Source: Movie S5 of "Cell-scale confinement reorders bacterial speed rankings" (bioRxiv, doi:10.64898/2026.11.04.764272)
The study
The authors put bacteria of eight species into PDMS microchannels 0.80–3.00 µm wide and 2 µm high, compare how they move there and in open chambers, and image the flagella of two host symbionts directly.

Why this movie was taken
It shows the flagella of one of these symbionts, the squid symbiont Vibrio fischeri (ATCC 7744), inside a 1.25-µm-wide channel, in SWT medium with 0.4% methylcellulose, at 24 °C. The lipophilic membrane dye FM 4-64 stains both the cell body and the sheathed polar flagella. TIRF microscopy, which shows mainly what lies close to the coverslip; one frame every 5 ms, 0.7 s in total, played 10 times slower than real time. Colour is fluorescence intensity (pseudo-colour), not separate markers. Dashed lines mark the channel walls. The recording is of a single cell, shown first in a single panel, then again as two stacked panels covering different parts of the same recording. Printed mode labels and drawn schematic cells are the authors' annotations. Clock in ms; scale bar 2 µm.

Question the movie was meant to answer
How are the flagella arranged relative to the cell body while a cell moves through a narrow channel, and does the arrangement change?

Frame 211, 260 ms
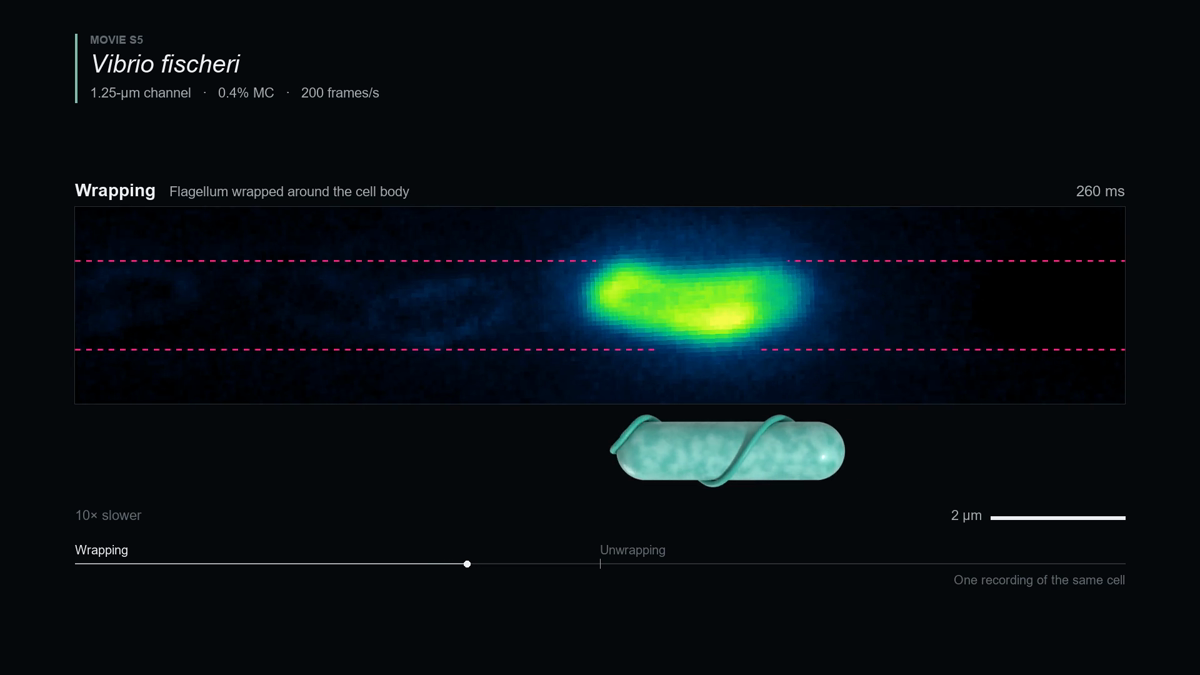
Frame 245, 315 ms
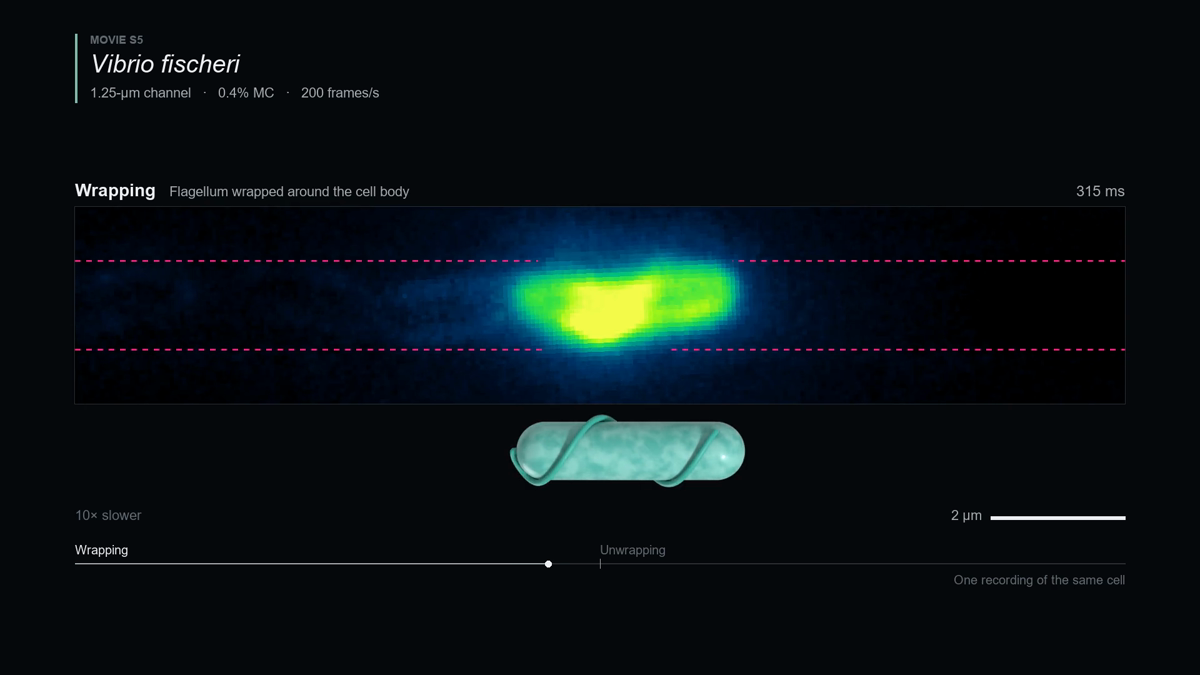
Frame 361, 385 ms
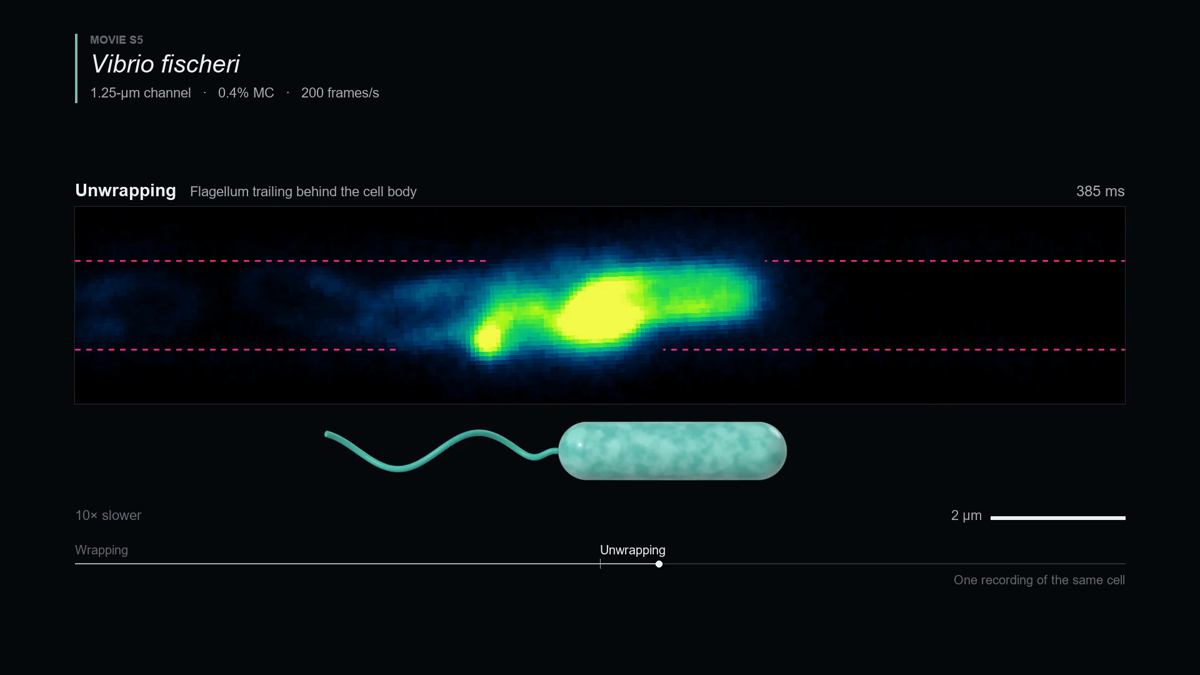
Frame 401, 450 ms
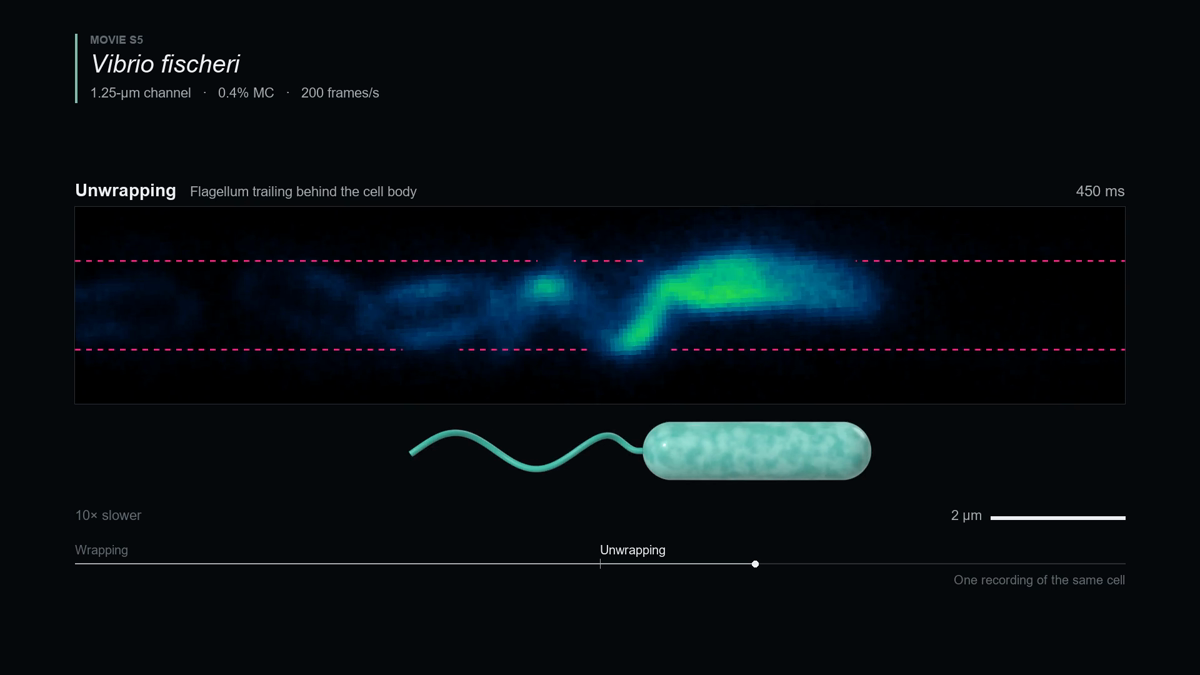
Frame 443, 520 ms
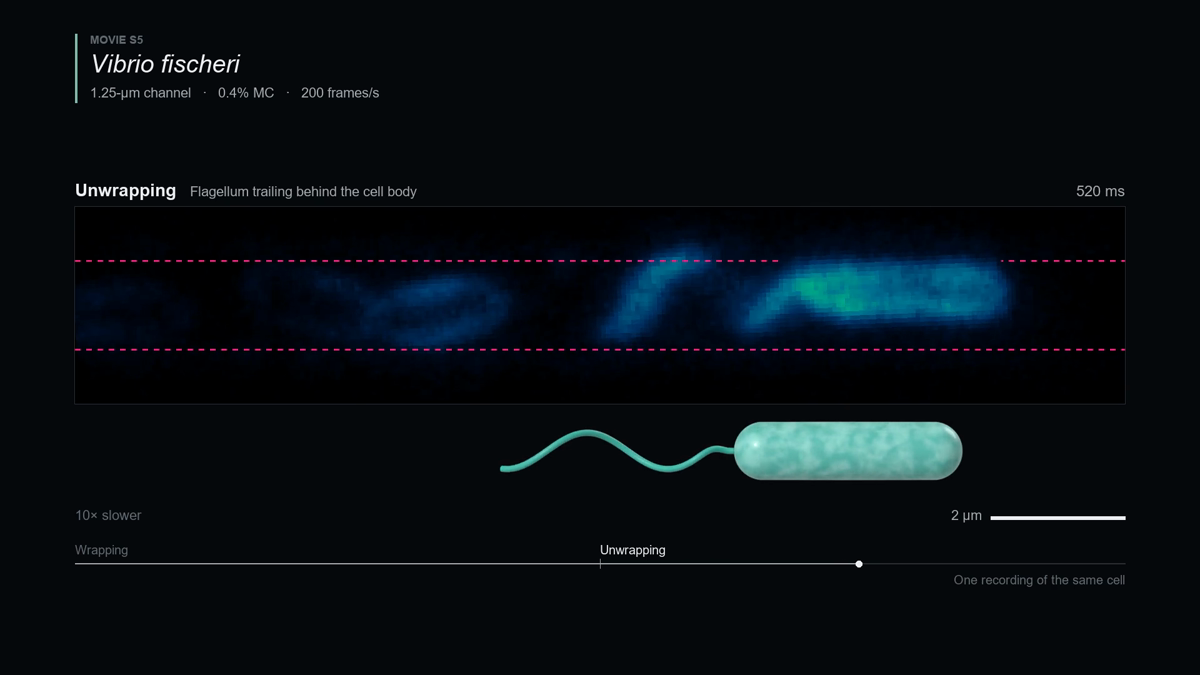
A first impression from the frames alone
Mixed intermediate: a thick kinked process with a bright end is out while an oblique band still crosses the body. Seen: at 385-395 ms a process with a bright knob at one wall projects from the pole, while a saturated oblique patch remains in the adjoining half-body. At 430 ms a crosswise band still lies over the body, although a long wave already trails. Inference: unwrapping may begin near the base, as known for P. putida, with distal turns still wrapped. The knob could then be the bend of a doubled-back loop rather than the filament tip. Alternatively, some flagella of the tuft may come off before others, or the band may be envelope close to the coverslip.

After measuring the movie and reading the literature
Tail emerges while a body patch remains
In one recorded Vibrio fischeri cell, swimming with flagella wrapped around it, the cell stalls beside a stuck cell for about 50 ms; a tail then grows from its pole while a bright patch on the body shrinks away from that pole, and the cell swims off the other way.

When a bacterium that screws itself through a channel with wrapped flagella turns back, the tuft must come off its body. Movie S5 catches this once in Vibrio fischeri (1 of 1 recorded transitions). The tests that would name the patch as filament, a flagellum-only label, a body-only control and unclipped data, cannot be run on this file.

The cell enters from the right at 21-26 um/s, flagellated pole first, with bands that change over its body from frame to frame. From about 315 ms it stands still and the pattern freezes: consecutive images correlate 0.95-0.99 up to 350 ms, against 0.28-0.89 at 150-310 ms. Its leading pole is then about 0.2-0.4 um from the end of a stuck cell. About 50 ms later a process appears at that pole. It is 0.8 um long at 380 ms, 1.8 um at 395 ms and 2.6 um at 425 ms, with an error of about 0.5 um. From 380 ms the bright patch on the neighbouring half-body retreats from its pole side, from 3.3 to 2.5 um behind the front, and is gone by 415 ms. The cell then swims right with a trailing helical tail; its leading edge covers about 2.3 um from 440 to 520 ms, or 28 um/s.

The reader was right that process and patch coexist at 385-395 ms. The order of events mildly favours release from the base. Some measurements do not fit neatly: the patch edge first moved outward, the patch grew again and lost its tilt at 400-405 ms, its 31-33 degree tilt is below the paper's 57 degrees, and its brightness ratio (at least 1.65, clipped) does not exceed values reached with the tail fully trailing (up to 2.08). A body tilted in the TIRF field remains a live rival.

The reader was not right about 430 ms. The ratio there (1.44) lies within the trailing range. Nor does the knob identify a doubled loop: it returns at 420 ms on an extended wave.

The paper says the cell switches modes; its figure shows only frames before and after, and a keyword search found no intermediate, pause or loop. The sequence is known in Pseudomonas putida, where the wrapped-to-push change starts proximally with a loop near the hook. A model says a pause helps it, and Caballeronia insecticola switches states in narrow passages. This is a new case of a known kind. The freeze beside an obstacle is the fresher lead, but with one event contact cannot be told from coincidence.

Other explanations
1. Body tilt or TIRF depth makes the rear half bright, and the filament is already free. For: rear/front ratios up to 2.08 with the tail trailing, and at 430-435 ms the front fades toward its tip, as a tilted body would; the patch loses its tilt at 400-405 ms. Against: at 385 ms the profile is a front plateau, a dip, then a step, whereas late profiles (480-515 ms) are nearly flat; but 440-450 ms still shows a hump at a similar place. About 30% for the 385 ms patch; the better explanation for the 430 ms band. 
2. Some flagella of the tuft come off before others. For: polar tuft. Against: no second process is seen, but single filaments cannot be resolved. About 15-20%; partly overlaps with the main reading. 
3. Knob as the bend of a doubled loop. For: base-first release requires a loop at some stage (inference). Against: the knob recurs at 420 ms on an extended wave, and its brightness relative to the body (clipped, at least 1.5-1.65) is not above that of the later tail (up to 2.5). About 25%; a helix turn or filament end fits equally. 
4. Splice or display artefact. The gain change at 350 ms is real and enlarges the patch, but the patch exists at lower gain and the process grows over successive distinct frames. Rejected for the process.

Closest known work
Nearest, PMC5711944 (opened): P. putida wrapped-to-push transition starts at the proximal end, a loop opens near the hook and grows, the bundle stretches out in a whip-like stroke and the cell reverses. Same order and reversal. Left as new: a sheathed V. fischeri tuft inside a channel, 5 ms steps, and a freeze beside an obstacle, in one cell. 
PMC9021275 (opened): model in which a pause aids wrapped-to-push and reversal without one may fail. Fits the freeze; theory only. 
PMC12820085 (opened): C. insecticola switches between wrapped and unwrapped in a narrow passage, with an 'incompletely wrapped' class; V. fischeri moved there, but no V. fischeri unwrapping sequence was found in the passages read. 
PMC6158295 (opened): H. suis extended-wrapped transitions. 
Zhuang et al. 2024 (V. fischeri push and wrapped swimming in viscous liquid), cited by the source, was not found in PMC and not read; it may show this step.

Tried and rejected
The 430 ms crosswise band as leftover wrapping: its ratio falls within the trailing control. 
The knob as a sign of a doubled loop: the same bright end recurs at 420 ms. 
Absolute intensity transfer from body to tail: abandoned because the display clips and the index is not linear across gains. 
Rotation rates: spectra from these short records disagreed between positions, so none is claimed. 
First analyses used a misplaced crop, faulty edge tracking and a half-phase frame mapping for the wrapped part; redone in checks. Checks stopped with errors; only the stuck-cell positions printed in a check are used. 
The apparent jump of the leading end at 435-440 ms reflects a faint, probably tilted front rather than fast motion.

